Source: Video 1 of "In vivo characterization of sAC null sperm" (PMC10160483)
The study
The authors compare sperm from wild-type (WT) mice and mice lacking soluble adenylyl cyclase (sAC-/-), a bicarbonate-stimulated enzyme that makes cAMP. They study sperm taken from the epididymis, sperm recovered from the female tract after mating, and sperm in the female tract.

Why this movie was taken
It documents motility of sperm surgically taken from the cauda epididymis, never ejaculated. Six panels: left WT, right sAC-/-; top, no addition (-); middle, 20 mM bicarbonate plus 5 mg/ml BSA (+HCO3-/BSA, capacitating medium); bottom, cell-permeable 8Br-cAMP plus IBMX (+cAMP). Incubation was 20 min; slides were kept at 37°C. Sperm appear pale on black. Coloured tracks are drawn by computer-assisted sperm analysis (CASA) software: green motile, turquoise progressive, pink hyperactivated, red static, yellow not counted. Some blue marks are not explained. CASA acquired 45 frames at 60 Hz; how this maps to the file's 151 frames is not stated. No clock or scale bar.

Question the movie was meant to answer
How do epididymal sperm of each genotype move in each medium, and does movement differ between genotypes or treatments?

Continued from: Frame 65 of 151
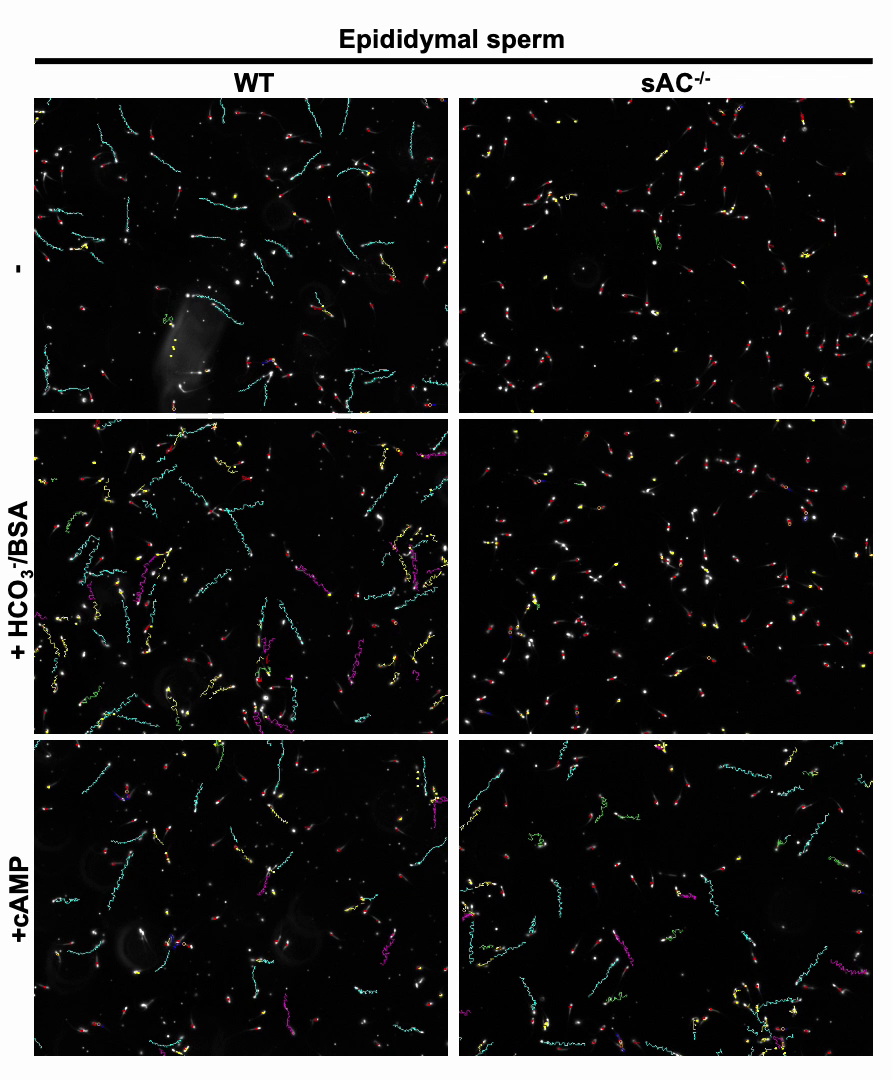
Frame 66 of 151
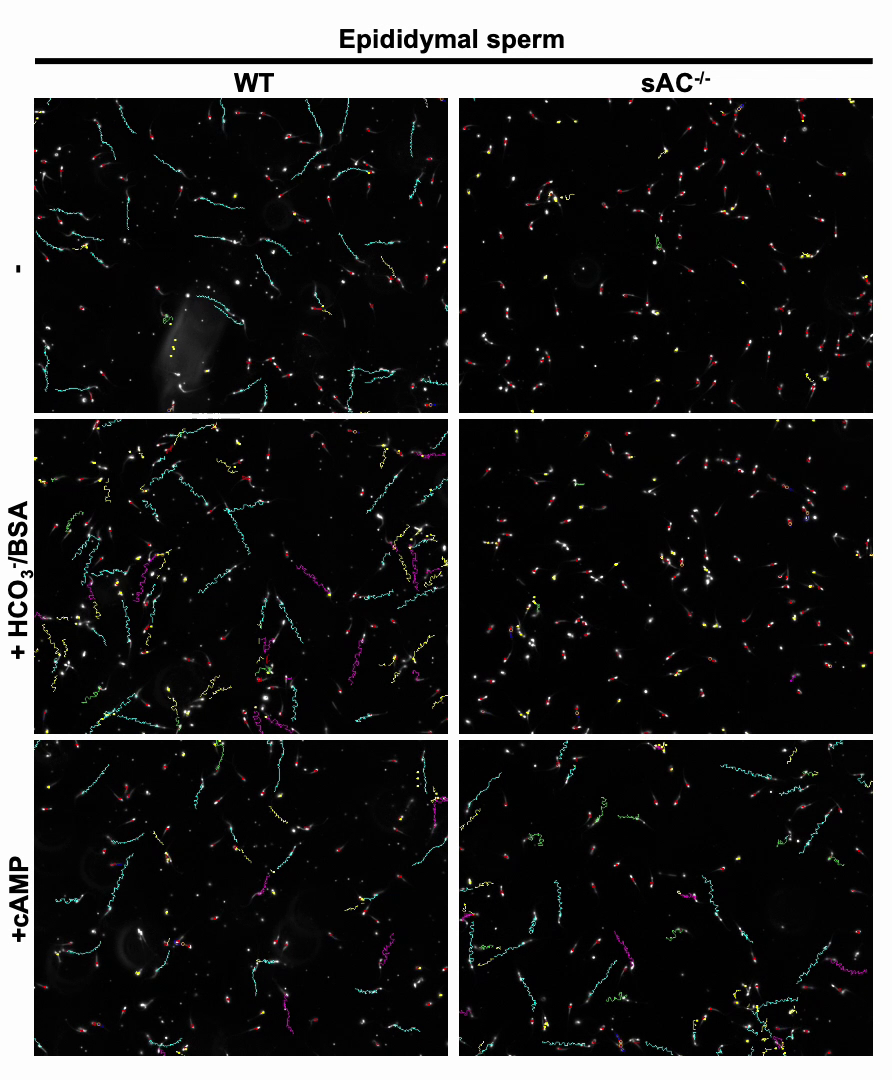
The sperm are not responding to anything new; the same short swimming bout has started over. Many WT sperm in bicarbonate/BSA that had reached the far ends of their paths are back at the starts in one step, some with the flagellum trailing off the track behind the head. Several WT sperm without additions do the same, while static neighbours stay put. This third reset comes 23 frames after the last, matching the earlier spacing and strengthening the inference that one brief CASA recording is looping. Each repeat shows the same cells, so it is not a replicate.

The sAC-/- clips without additions and in bicarbonate/BSA restart here too, and nearly all their heads show no comparable return. Their start and end positions nearly coincide, which fits a flagellum whose beat, without sAC-derived cAMP, generates too little thrust for travel. The exceptions are the minority that twitch or pivot, which change posture, and the one motile cell without additions, which goes back to the start of its short path.

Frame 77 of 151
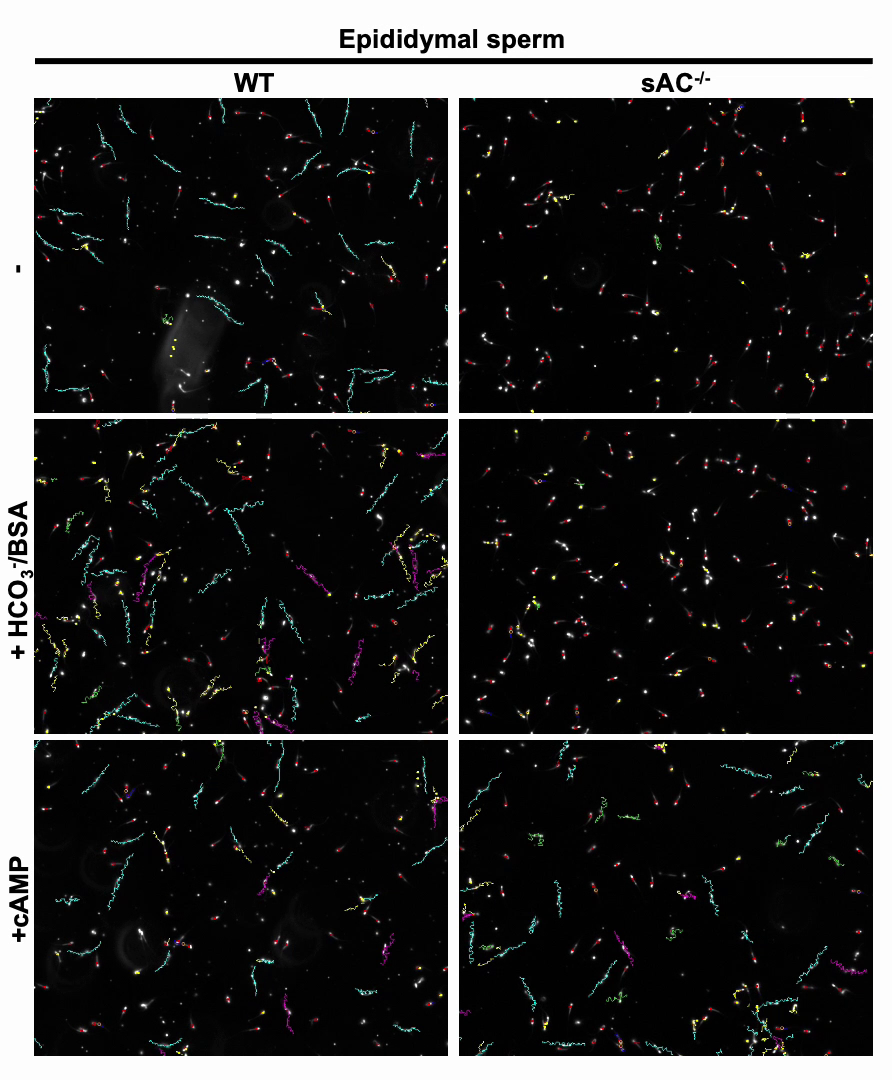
Motile WT sperm are again partway through the same swimming bout, with dynein-driven flagellar beating moving their heads gradually from the track starts. This third pass matches frames 31 and 54, so it confirms the movement without adding a new response or independent cells.

In WT bicarbonate/BSA, cells scored hyperactivated still gain ground along wide zigzags. Their beat therefore swings the head strongly but still pushes the cell forward, at least over this short bout. Known from other work, full hyperactivation can make paths much more erratic, so these cells may be at an early stage.

Some rescued sAC-/- sperm in cAMP also follow zigzag tracks, and a few are scored hyperactivated. The machinery for vigorous bends therefore probably works without sAC once cAMP is supplied. Nearly all sAC-/- heads in the other media again stay put, consistent with bicarbonate needing sAC to drive effective swimming.

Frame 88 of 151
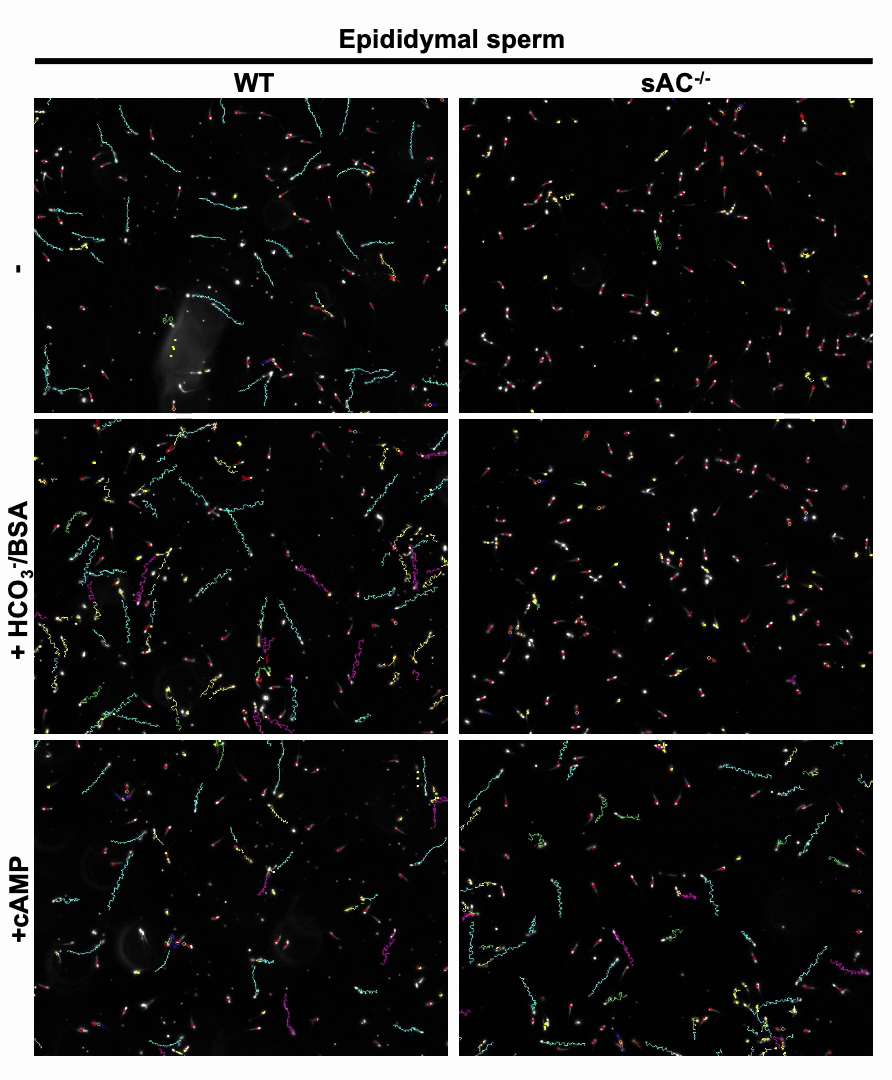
Motile WT sperm finish the same swimming bout. Without additions and in bicarbonate/BSA, heads that were partway along at frame 77 move gradually to near the ends of their tracks. This matches frames 42 and 65, so it is neither a new response nor an independent sample.

With cAMP, both genotypes include progressive, static and a few hyperactivated cells. That convergence is expected if 8Br-cAMP acts downstream of sAC, because the cell no longer needs to make its own signal. They are not identical in these fields: sAC-/- progressive tracks are about one and a half times as long as WT ones and zigzag more widely, and more sAC-/- cells have the short, tangled paths scored only as motile. One field per condition cannot show whether that is a real genotype effect. The many static WT cells in cAMP also suggest that the non-responding sAC-/- cells need not reflect a defect specific to the mutant.

Nearly all sAC-/- heads in the other two media again keep their positions, so bicarbonate still gives no convincing propulsion without its target enzyme.

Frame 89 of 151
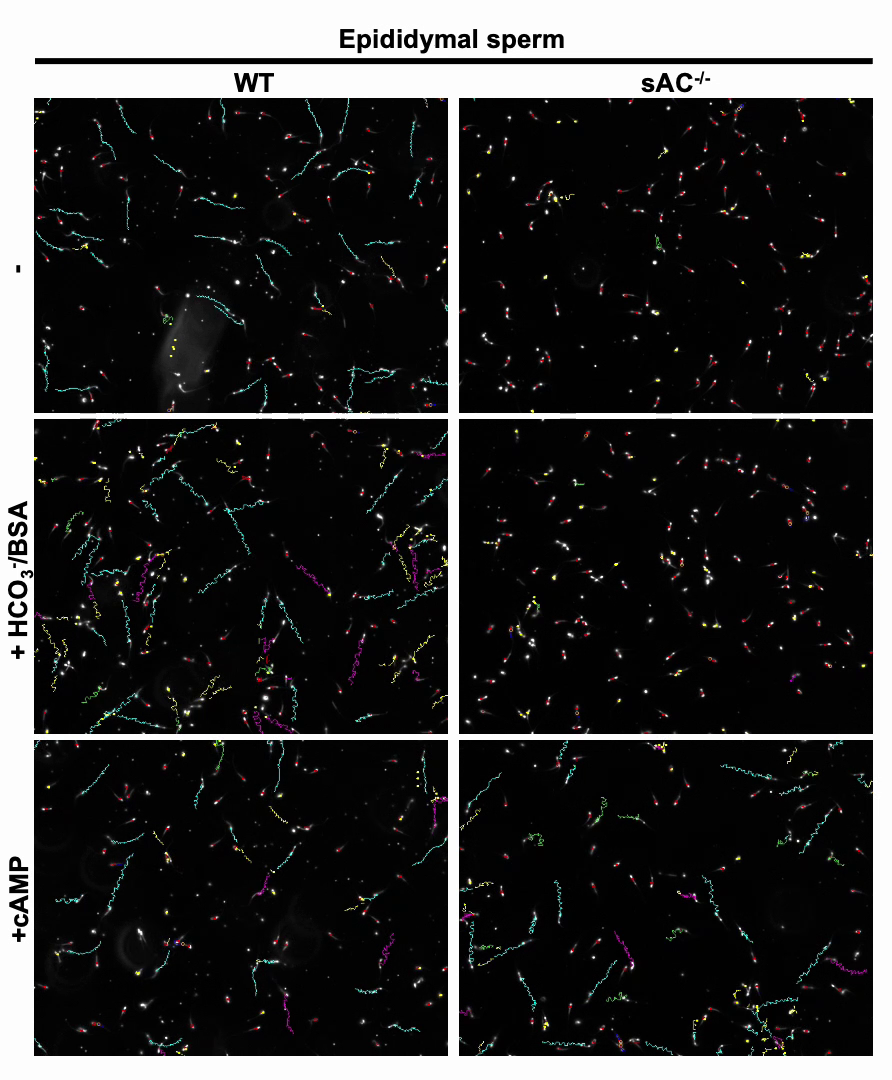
The sperm have not changed their behaviour; the same brief swimming bout has started again. Many WT sperm in bicarbonate/BSA jump from the far ends of their zigzag paths back to the starts in one step, several with the flagellum now extending off the track behind the head. Some WT sperm without additions reset too, while static neighbours stay put. This fourth reset again comes after 23 frames, so the looping interpretation is now well supported.

In WT bicarbonate/BSA, several paths marked "not counted" are long zigzags much like those of counted swimmers. Some excluded cells were therefore probably also beating vigorously, perhaps left out because their paths crossed or were incomplete, so the scored tracks may understate WT movement here.

Nearly all sAC-/- heads without additions or in bicarbonate/BSA show no comparable return, as expected if their flagella generate little net thrust without sAC-derived cAMP.

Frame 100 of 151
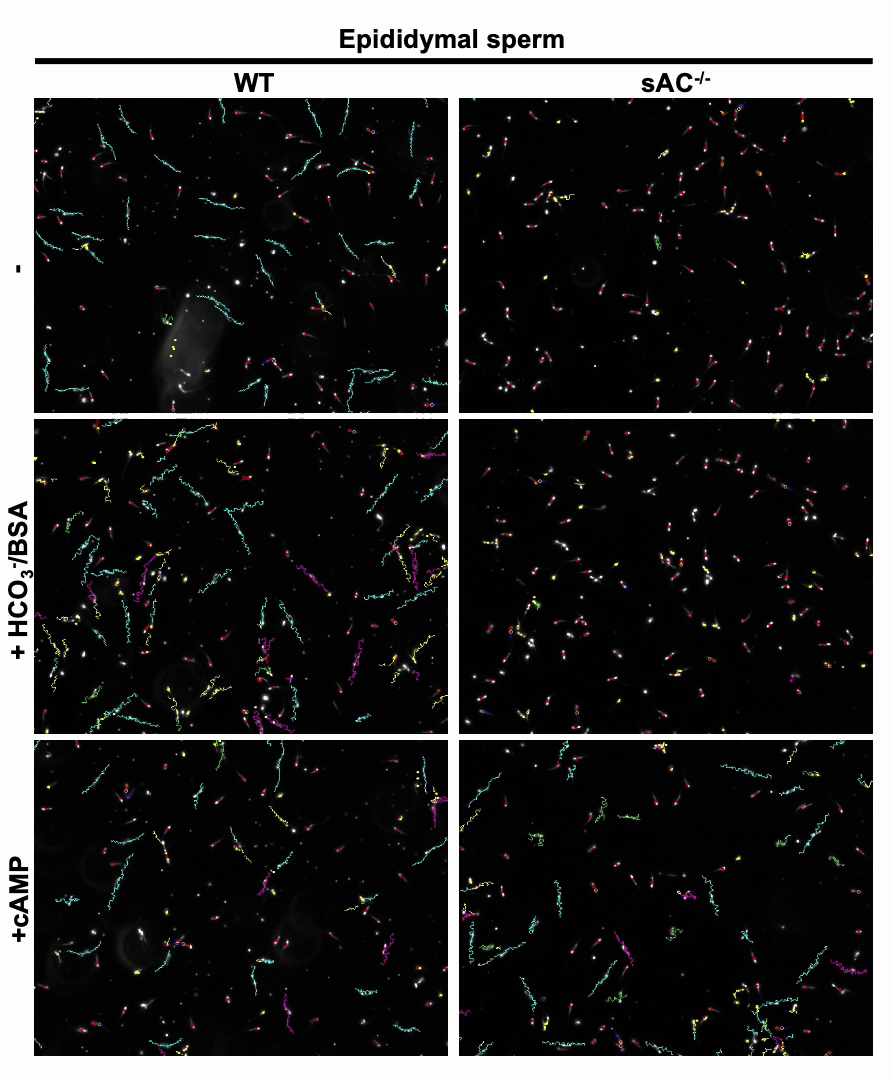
Motile WT sperm are again partway through the same looped bout, pushed by continuous flagellar beating. Without additions and in bicarbonate/BSA, heads that were at their track starts at frame 89 advance step by step to lie along the paths, with no jump. This fourth matching pass adds no new cells or response.

Several rescued sAC-/- sperm in cAMP also advance. They can sustain thrust for the whole pass, so they must have enough ATP to keep dynein working at least this long. An absolute energy shortage is therefore an unlikely explanation for the stillness of sAC-/- sperm in the other media, unless cAMP itself also raises ATP production, which this movie cannot test.

Nearly all sAC-/- heads without additions or in bicarbonate/BSA hold their positions once more, still consistent with missing cAMP drive.

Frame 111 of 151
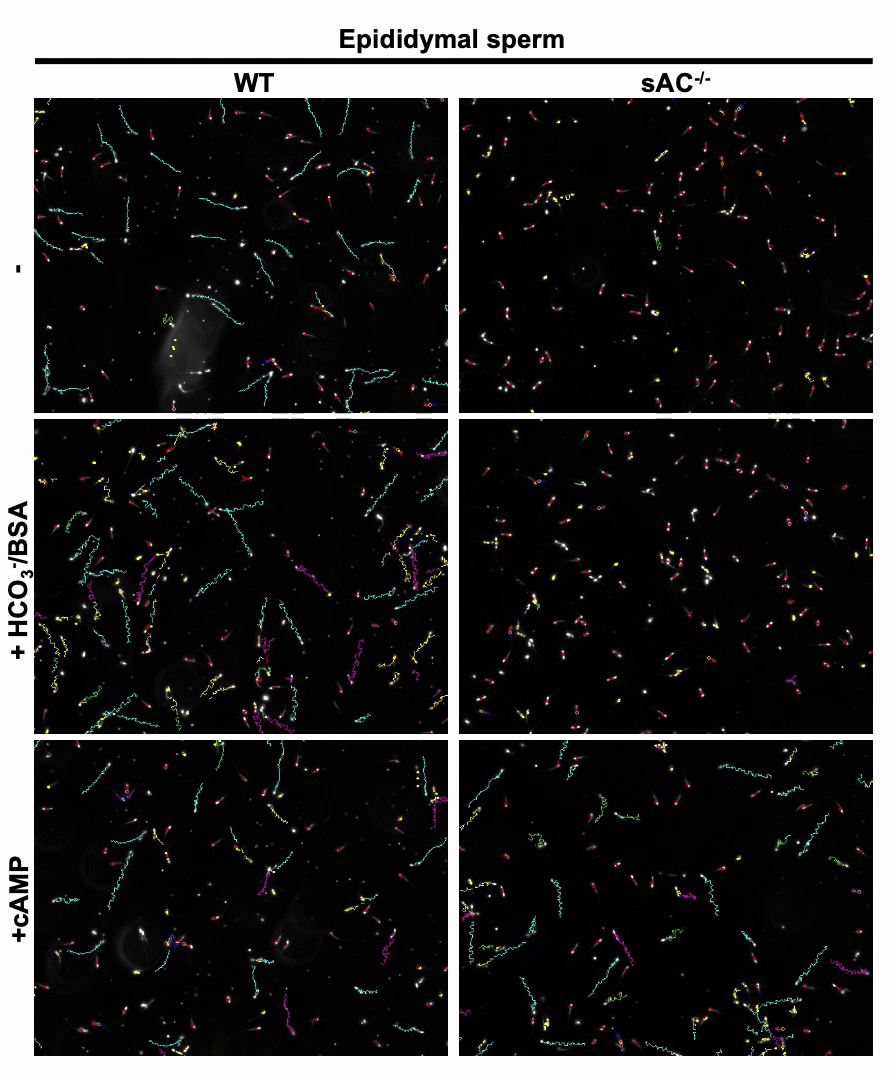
Motile WT sperm complete the same looped swimming bout. Without additions and in bicarbonate/BSA, heads that were partway along at frame 100 advance gradually to near their track ends, with no jump. This matches frames 42, 65 and 88, so it shows continuous flagellar thrust but no new response.

Several sAC-/- sperm in cAMP also finish long tracks, while nearly all those in the other two media stay in place. IBMX slows cAMP breakdown and 8Br-cAMP supplies the signal, but here they were added together, so the movie cannot separate them. In other work, sAC-null sperm still contain some cAMP, presumably from transmembrane cyclases, yet forskolin, which stimulates those enzymes, did not make them swim; 8Br-cAMP rescued them in a dose-dependent way even without IBMX (PMC11855772). 8Br-cAMP is therefore probably the main driver of rescue here, perhaps through PKA. Bicarbonate and BSA were likewise combined, so the wider WT zigzags cannot be assigned to bicarbonate alone.

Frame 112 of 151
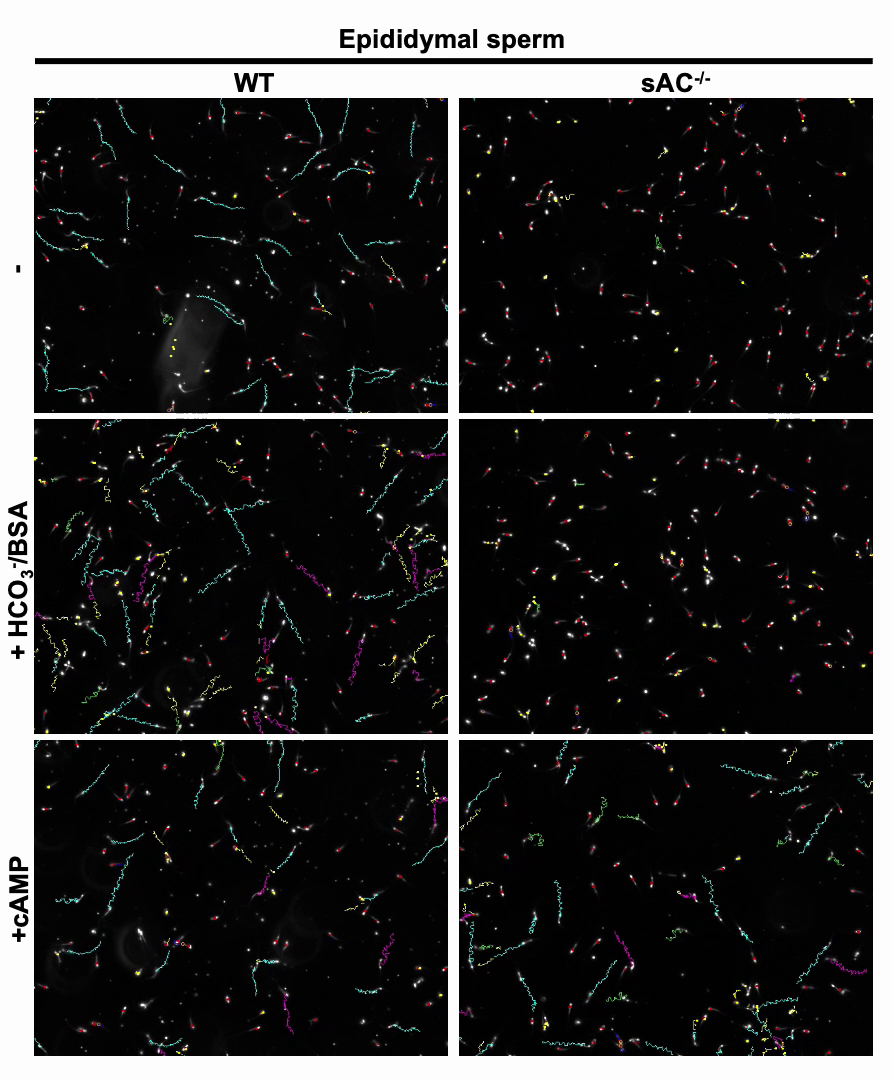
The sperm show no new response; the same short swimming bout has restarted. In one step, many WT sperm in bicarbonate/BSA return from the far ends of their zigzag tracks to the starts, some with the flagellum trailing off the path behind the head. Several WT sperm without additions reset too, while static neighbours stay put. This fifth reset again follows a 23-frame interval, so it adds no independent cells.

The starting posture does show how these cells swim: the head leads and the flagellum pushes from behind. Known from other work, bends travel from the base of the flagellum toward its tip, driving the cell head-first; individual waves cannot be followed here.

Nearly all sAC-/- heads without additions or in bicarbonate/BSA show no comparable return. Their flagella are present, so probably they either fail to propagate bends or make bends too weak for thrust without sAC-derived cAMP. Head positions alone cannot separate these possibilities.

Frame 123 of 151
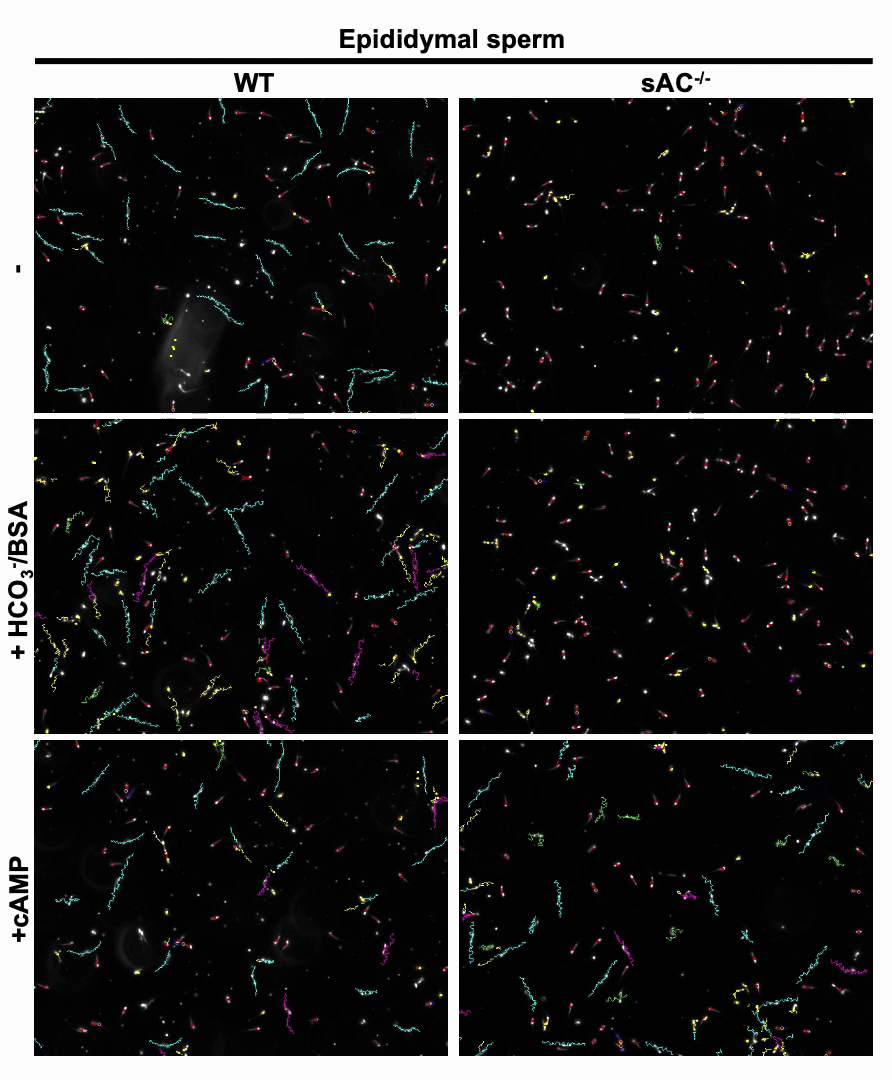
Motile WT sperm are again partway through the same looped bout. Without additions and in bicarbonate/BSA, heads that were at their track starts at frame 112 advance gradually along the paths with no jump, driven by continuous flagellar beating. This matches the earlier mid-pass frames, so there is no new response.

Several sAC-/- sperm in cAMP also move inward along their long tracks, while nearly all those in the other two media stay in place. Known from other work, mature sperm make essentially no new RNA and little if any new protein from nuclear genes. The rescued cells therefore probably respond within the 20 min incubation using proteins already in place, with PKA phosphorylating existing flagellar components. If so, these responding cells assembled a usable motor and signalling pathway without sAC and lacked mainly the acute signal, although the movie shows movement and not phosphorylation.

